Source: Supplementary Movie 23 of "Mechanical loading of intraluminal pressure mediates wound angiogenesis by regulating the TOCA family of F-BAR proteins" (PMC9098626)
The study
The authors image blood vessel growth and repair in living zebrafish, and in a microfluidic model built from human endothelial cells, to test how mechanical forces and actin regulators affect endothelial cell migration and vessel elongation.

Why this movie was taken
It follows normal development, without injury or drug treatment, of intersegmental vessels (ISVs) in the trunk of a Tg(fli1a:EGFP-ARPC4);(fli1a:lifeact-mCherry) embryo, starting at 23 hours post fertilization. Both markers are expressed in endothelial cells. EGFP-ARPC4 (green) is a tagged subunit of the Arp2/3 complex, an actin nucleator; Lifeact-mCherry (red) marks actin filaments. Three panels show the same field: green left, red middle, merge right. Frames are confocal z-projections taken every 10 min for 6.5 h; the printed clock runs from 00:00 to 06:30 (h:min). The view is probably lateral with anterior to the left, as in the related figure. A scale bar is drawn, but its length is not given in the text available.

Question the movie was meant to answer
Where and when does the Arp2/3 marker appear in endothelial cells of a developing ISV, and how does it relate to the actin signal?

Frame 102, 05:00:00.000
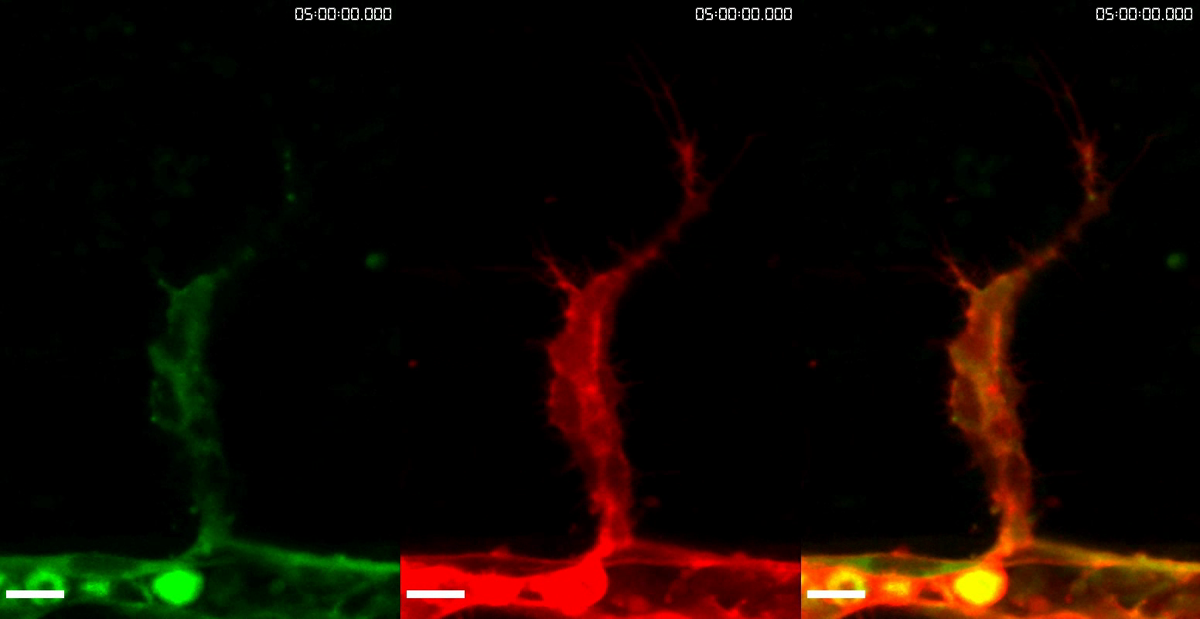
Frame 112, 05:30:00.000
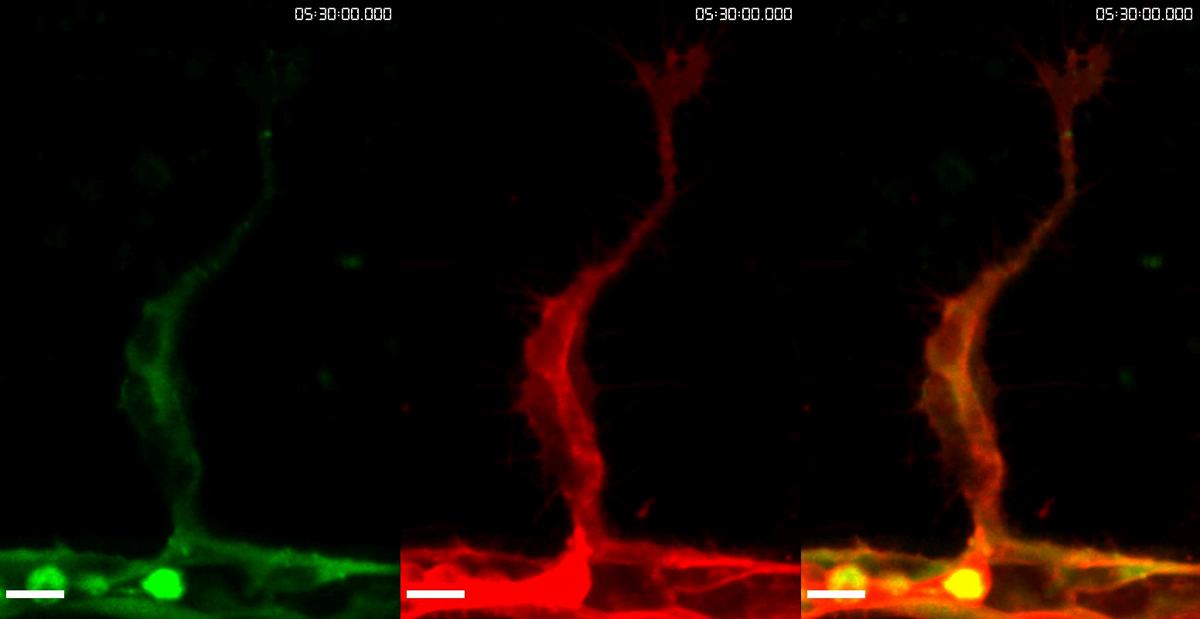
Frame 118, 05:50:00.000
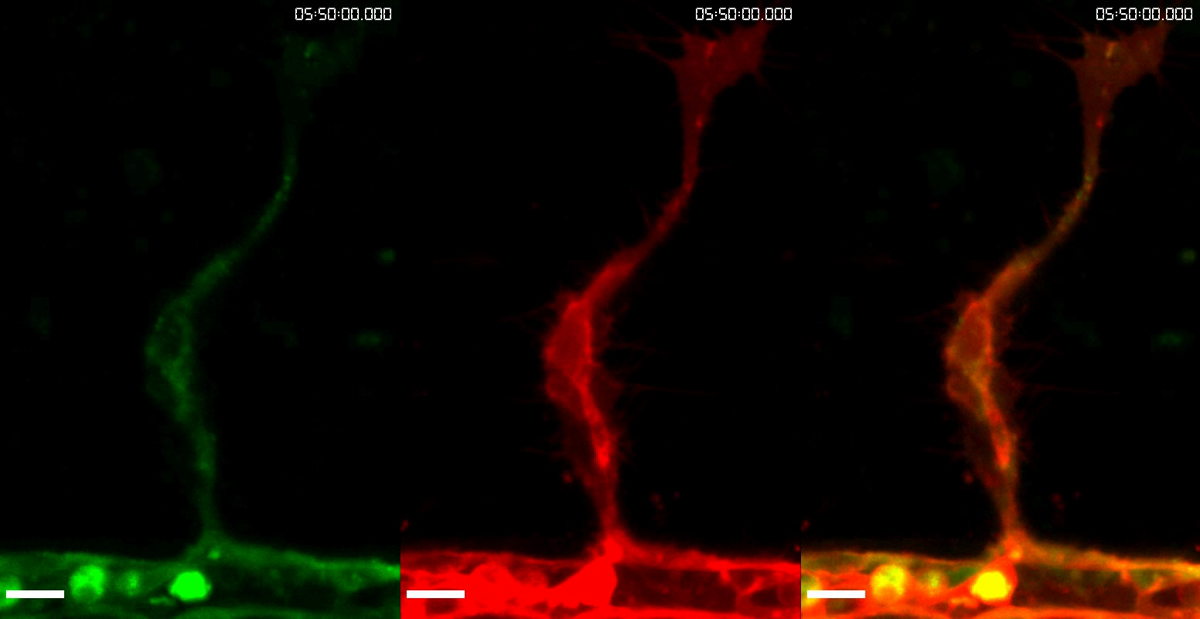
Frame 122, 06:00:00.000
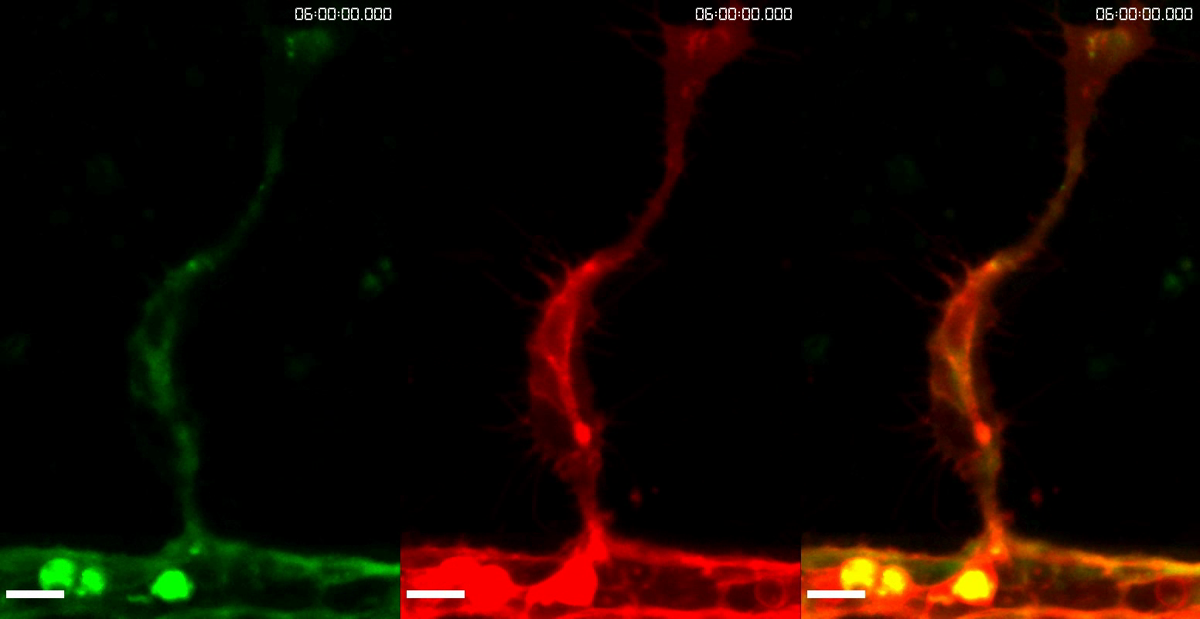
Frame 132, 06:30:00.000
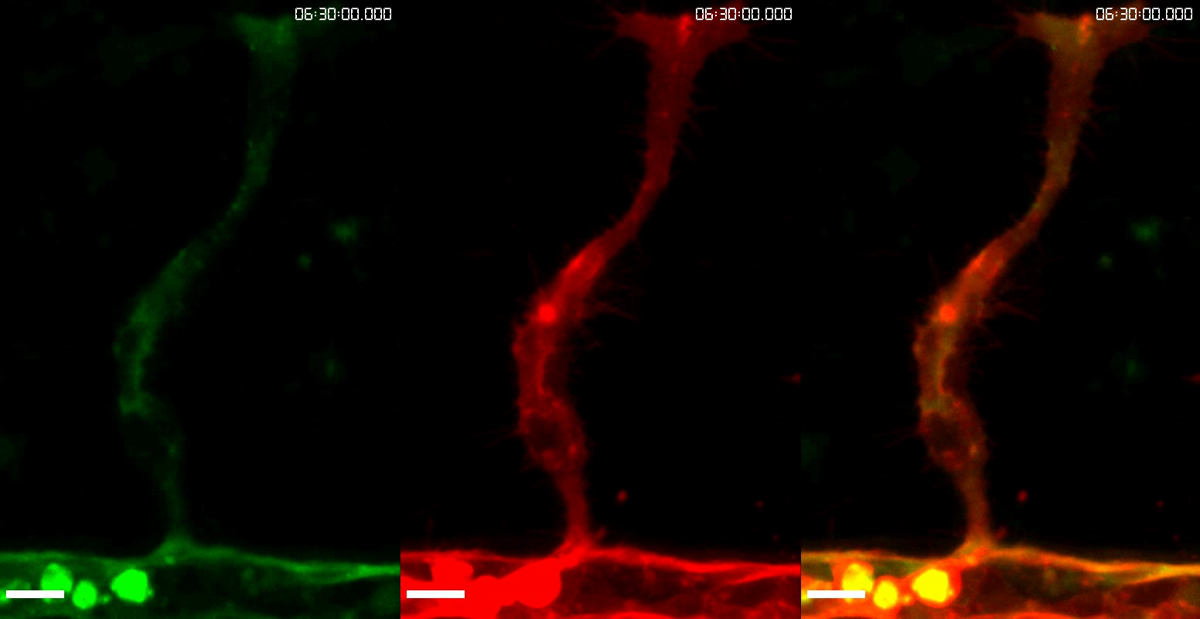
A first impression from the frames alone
A compact Lifeact knob climbs the stalk while the front spreads. Seen: a Lifeact streak along the stalk ends bluntly at 5:50, condenses into a knob by 6:00, lies mid-stalk by 6:20 and reaches the bend by 6:30. ARPC4 is raised there at 6:00-6:20. The Lifeact-rich body above shifts into the stem over the same period. Known: migrating cells can contract and detach their rear, and junctions between ISV cells remodel. Inference: this is the retracting rear of the tip cell passing over its neighbours, so a late cell rearrangement may carry a focal actin structure that also contains Arp2/3. The background looks at fronts, so a rear structure is unexpected.

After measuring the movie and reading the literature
Bright actin knob, probably a cell's retracting tail
In one growing fish blood vessel, a bright, 3-micrometre blob of actin climbs about 27 micrometres in 40 minutes below a cell body that moves into the vessel's new stem, and it is probably the end of that cell's retracting tail.

What cannot be tested here comes first: there is no marker of cell borders, junctions or myosin, so whose structure this is, and whether it contracts, remain inference. It is one event in one vessel; 0 of 5 other movies show it, including the single matched one, Movie 26.

As a sprout leaves the aorta, cells near its tip must travel dorsally while neighbours keep the stalk whole. This movie was made to look at the front of that process. Late in it, something happens at the back.

At 5:40 a Lifeact-bright strand runs down the lower stalk. At 5:50 it ends bluntly above the aorta; by 6:00 it has rounded into a knob about 3 µm across. The knob climbs to the bend below the stem: 27 µm in 40 min, while the aortic root stays put. Its contrast over the stalk rises from at most 2.3 to 2.5-3.3, helped by a falling stalk median. The observation is confirmed at 5 of 5 time points.

The knob sits at the lower end of a bright strand joined to a bright oval cell body. As it rises, stem Lifeact goes up 2.3-fold from 5:30, though only 1.5-fold from 5:10, and mid-stalk Lifeact falls by about a third, not smoothly. A dimmer cell with a dark nucleus-like area is left below. The best reading, at about 70%, is a cell withdrawing its tail over its neighbours. Lifeact nearest the aorta fades gradually from 4:50, so when and where it let go is unknown. A shrinking junction is the main rival and may be part of the same event.

The Arp2/3 part came out mostly negative. Green is high at the knob, but the green/red ratio matches the stalk at 4 of 5 times, and the green peak coincides with the knob at 2 of 5.

The paper does not discuss the knob, though it is visible, unmarked, at 6.5 h in Supplementary Fig. 13a. The nearest paper opened is on rasip1 mutants, where a stalk cell detaches at the base and retracts dorsally. Actin and junctions also retract together in vein pruning. What is left as new is the compact actin tail in one unperturbed vessel.

The useful next test is VE-cadherin or mosaic membrane label with a myosin II reporter at 1-min intervals from 28 hpf. A knob inside the same outline as the front, carrying myosin, is a retracting rear; one on a closing VE-cadherin ring is a junction.

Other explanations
1. Shrinking junctional ring or contact patch between the bright cell and its neighbour, about 18%. For: F-actin lies on endothelial junctions and moves with retracting junctions (PMC8318303); the strand follows cell borders. Against: compact, very bright, and it follows a cell body. It overlaps the main reading, since a retracting tail must shed or shrink its junctions. A junction marker is needed; not available.
2. Late cytokinetic remnant or midbody, about 4%. Against: no rounding seen in the frames viewed from 5:00 to 5:50; a short division between samples cannot be excluded.
3. Debris, vesicle, blood cell or luminal pocket, about 4%. Against: lies within the stalk outline, steady size, continuous with a strand; debris beside the stalk does not climb, judged by eye.
4. Several unrelated puncta or a display artefact, about 4%. Against: continuous track, no root drift, repeated frames near identical. For: the 11 µm step at 6:10-6:20 means identity there rests on size and place; scattered spots of equal contrast occur in Movie 24.

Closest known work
Nearest, PMC8380458 (opened), Rasip1: in many wild-type ISVs two stalk cells keep contact with the aorta; in rasip1 mutants one cell's junction detaches at the base and the cell retracts dorsally. Same: dorsal retraction of one cell's lower end while another remains. Differs: mutant, followed with VE-cadherin; no actin knob in the passages read. Wild-type detachment was counted (Fig. 1D), but the value is not in the text read, so wild-type events are not excluded.
Left as new: a compact Lifeact knob at the lower end of a withdrawing cell in 1 unperturbed ISV.
PMC8318303 (opened), klf6a: in caudal vein pruning, Lifeact and cdh5 retract together. Differs: vessel, pruning, slower, no Arp2/3 in passages read.
PMC4610218 (opened): junction rearrangement in segmental arteries; cites Blum 2008 (not opened) for complex ISV rearrangements.
PMC6240100 (opened): rearrangement limited by actomyosin; F-actin imaging of retraction under PI3K inhibition.
PMC11841990 (opened): Lifeact tip cells; retraction described is of protrusions in aquaporin mutants.
Abstracts only: PMC5738342 (Arp2/3-driven junction lamellipodia); PMC7380942 and PMC3808352 (RhoA and rear retraction).

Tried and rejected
Stage drift (root row stable); spliced or repeated frames; unrelated puncta (continuous track). Selective ARPC4 enrichment: rejected as a sustained feature, present at 1 of 5 times. Spot contrast as a stand-alone test: rejected, since scattered spots in Movie 24 reach 3.8. A bleed-through test on bright red pixels was uninformative; very green pixels, probably aortic and blood cells, dominate it. An abrupt release from the aorta at 5:40-5:50: not supported, as basal Lifeact fades from 4:50. The automatic search at 5:30-5:40 picked mid-stalk signal, not a precursor knob.

